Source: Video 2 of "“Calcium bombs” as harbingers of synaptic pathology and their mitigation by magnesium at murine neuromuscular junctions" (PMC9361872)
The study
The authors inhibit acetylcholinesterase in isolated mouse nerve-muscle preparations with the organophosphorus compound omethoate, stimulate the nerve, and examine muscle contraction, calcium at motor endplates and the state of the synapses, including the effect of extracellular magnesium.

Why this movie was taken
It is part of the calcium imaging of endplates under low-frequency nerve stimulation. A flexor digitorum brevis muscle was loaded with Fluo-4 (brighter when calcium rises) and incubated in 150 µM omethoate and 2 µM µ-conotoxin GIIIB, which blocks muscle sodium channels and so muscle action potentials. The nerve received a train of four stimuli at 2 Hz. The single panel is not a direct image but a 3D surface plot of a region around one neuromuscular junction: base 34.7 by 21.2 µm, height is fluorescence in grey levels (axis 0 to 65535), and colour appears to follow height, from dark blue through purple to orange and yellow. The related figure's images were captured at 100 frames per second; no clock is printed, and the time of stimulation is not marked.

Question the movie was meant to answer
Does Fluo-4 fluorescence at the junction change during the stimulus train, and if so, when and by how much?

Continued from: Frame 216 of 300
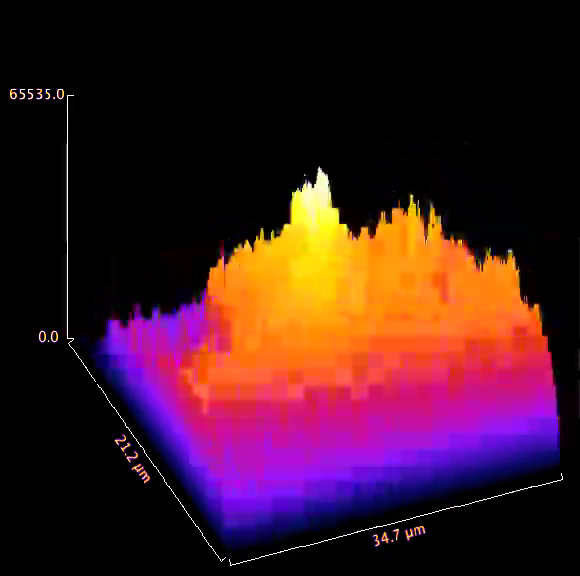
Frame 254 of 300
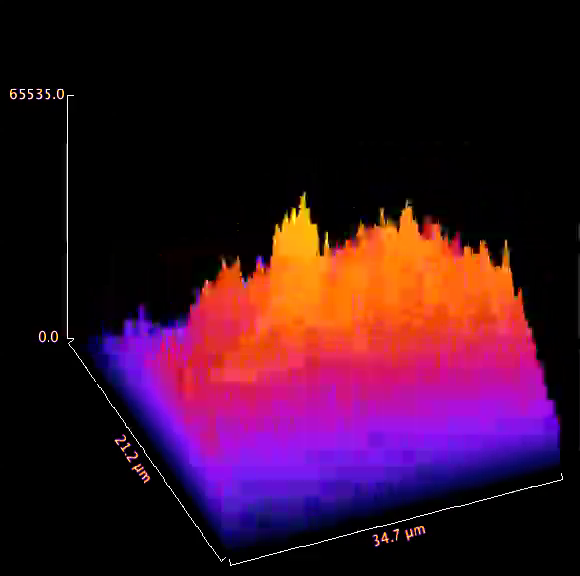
The junction does not respond again 50 frames after the last onset, for the first time since the train began. A fifth rise would have been due near frame 251, but by frame 254 Fluo-4 is still falling. The earlier rises therefore depended on the four stimuli. This argues against a self-sustaining calcium rhythm or extra nerve firing, which acetylcholinesterase inhibition can provoke in other preparations.

The compartments empty in the same order as before. The outer flank and far hump are at or near rest early in this interval, and the near shoulder declines gradually. The persistent patch leaves the top of the scale about 200 ms after onset, if frames are 10 ms apart, then falls steadily and narrows, losing roughly a seventh of full scale by 530 ms. This timing falls within the range of the earlier responses, so four stimuli have not visibly slowed the patch's clearance, even though they have left more calcium in it. Its signal is still well above the level before the train, about half of its total rise remaining near 450 ms. Movement is over by about 200 ms, so this long fall is calcium loss.

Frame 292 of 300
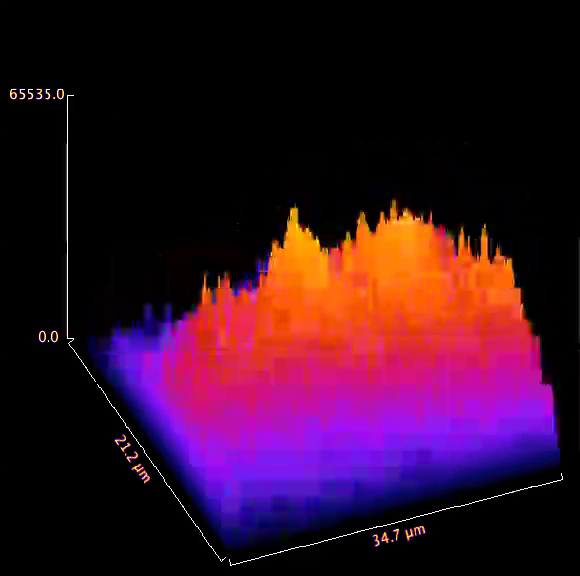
The persistent patch is emptying most of its remaining calcium, and no fifth response appears. The patch loses roughly a twelfth of full scale, mostly between about 600 and 800 ms after the last onset if frames are 10 ms apart, then changes little beyond flicker. By about 910 ms it no longer towers over the far hump, which holds steady as if at rest. The near shoulder also sinks modestly. The patch stays in place, so its fall is calcium loss rather than movement, and the fibre has finished relaxing.

With no new stimulus to refill it, the patch takes the better part of a second to approach rest. That explains the stepwise residue seen during the train: at 2 Hz each stimulus arrived when the patch was only partly emptied. Prolonged store release, slow removal in the sarcoplasm beneath the synapse, or slow exit from a subsynaptic nucleus would all fit. Despite omethoate, four stimuli leave no sustained calcium overload in the wider fibre, and in the patch only a small residue.

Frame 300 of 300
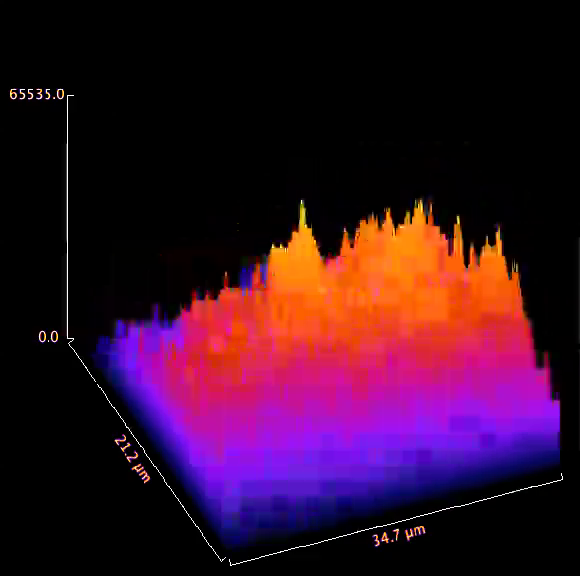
The junction has settled into a nearly quiet state, with no further calcium event by about 1 s after the fourth stimulus if frames are 10 ms apart. The persistent patch, the far hump and the trough between them only flicker, and their tall points appear and vanish singly. The hump and trough are at their starting levels, but the patch still stands slightly proud, by roughly 5–10% of full scale, so its recovery is not quite complete. The fibre also lies about 1–1.5 µm from where it began, which could be slight residual shortening or slow drift.

Across the record, each of four stimuli raised Fluo-4 within one frame by roughly a fifth to a quarter of full scale over much of the region. Broad clearance took a few hundred milliseconds, while the patch emptied over most of a second and built up calcium from stimulus to stimulus. The synapse therefore kept responding, and the wider fibre kept clearing calcium, under omethoate. In other work on this muscle, conotoxin without an acetylcholinesterase inhibitor left no visible endplate signal (PMC9826304), so the inhibition probably matters here. Without an untreated junction, however, this movie cannot show how much, and stimulus-locked movement and the top of the scale leave true sizes uncertain.

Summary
The motor terminal releases acetylcholine, nicotinic receptors depolarise the endplate, and calcium enters or is released in the fibre, then buffers and SERCA pumps remove it. Here omethoate should prolong acetylcholine action and conotoxin should prevent the muscle spike. Assuming 10 ms per frame, Fluo-4 stayed at baseline for 0.5 s, then rose abruptly at about 0.5, 1.0, 1.5 and 2.0 s (frames 51, 101, 151 and 201). Each rise covered most of the region within one frame and peaked within about 10–50 ms. The margins cleared first, reaching rest in 100–200 ms. A patch about 6–7 µm wide, probably the endplate or its most active part, stayed near the top of the scale for about 200–250 ms, then emptied over most of a second. With stimuli every 0.5 s it never emptied between them, so calcium accumulated stepwise there while the wider fibre returned to baseline each time. The tissue also jumped by about 2–3 µm at each stimulus and slid back by about 250 ms, probably a small local contraction and its relaxation. No fifth rise came at 2.5 s, and by 3.0 s the junction was quiet, with a small residue left in the patch.

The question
Yes: Fluo-4 fluorescence rises four times, once per stimulus. The movie answers "whether" clearly and "when" well: onsets at frames 51, 101, 151 and 201 are 50 frames apart, matching 2 Hz at 100 frames per second, although no stimulus marker confirms latency. It answers "how much" only partly. Onset jumps were roughly a fifth to a quarter of full scale over much of the region. In the patch they fell from about a fifth at the first stimulus to about a tenth at the last, because it started higher each time and met the top of the scale. The patch's level just before each stimulus was about 62, 78, 84 and 85% of full scale. Away from the patch the starting levels did not change, and peaks stayed similar or fell slightly. Height is in grey levels, not calibrated calcium, and movement may distort it. Frames 1–50 give the baseline; 254–300 show the return. Without an untreated junction, omethoate's contribution cannot be measured here, but elsewhere in this muscle conotoxin without an acetylcholinesterase inhibitor left no visible endplate signal (PMC9826304).

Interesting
1. Calcium accumulates in the patch during only four stimuli at 2 Hz. The residue is well supported; its levelling off after the third stimulus is less certain because the patch repeatedly reached the top of the scale, where its noise also shrank. This could be an early, mild form of the lasting endplate signal seen in the study's 20 Hz recording, where two endplates stayed bright after the rest of the fibre dimmed. Longer trains at several frequencies, with and without omethoate and with a lower-affinity dye, would test it.

2. The patch rises as promptly as its surroundings but empties slowly. That fits the endplate with prolonged local release, such as through IP3 receptors, or slow removal. It fits a subsynaptic nucleus less well, since a nucleus should also fill with a delay. Its identity is not shown. Receptor and nuclear labels and IP3-receptor block would test this.

3. The tissue moves with each stimulus despite conotoxin, and calcium rises across tens of micrometres within one frame, too fast for diffusion from receptors alone. Local endplate contraction under conotoxin is known when acetylcholinesterase is inhibited (PMC9826304), but the wide rise could also mean spread of depolarisation or incomplete sodium-channel block. The patch kept its calcium after the movement had relaxed. Membrane-potential recording, a contraction blocker and a calcium-insensitive reference dye would separate these causes.

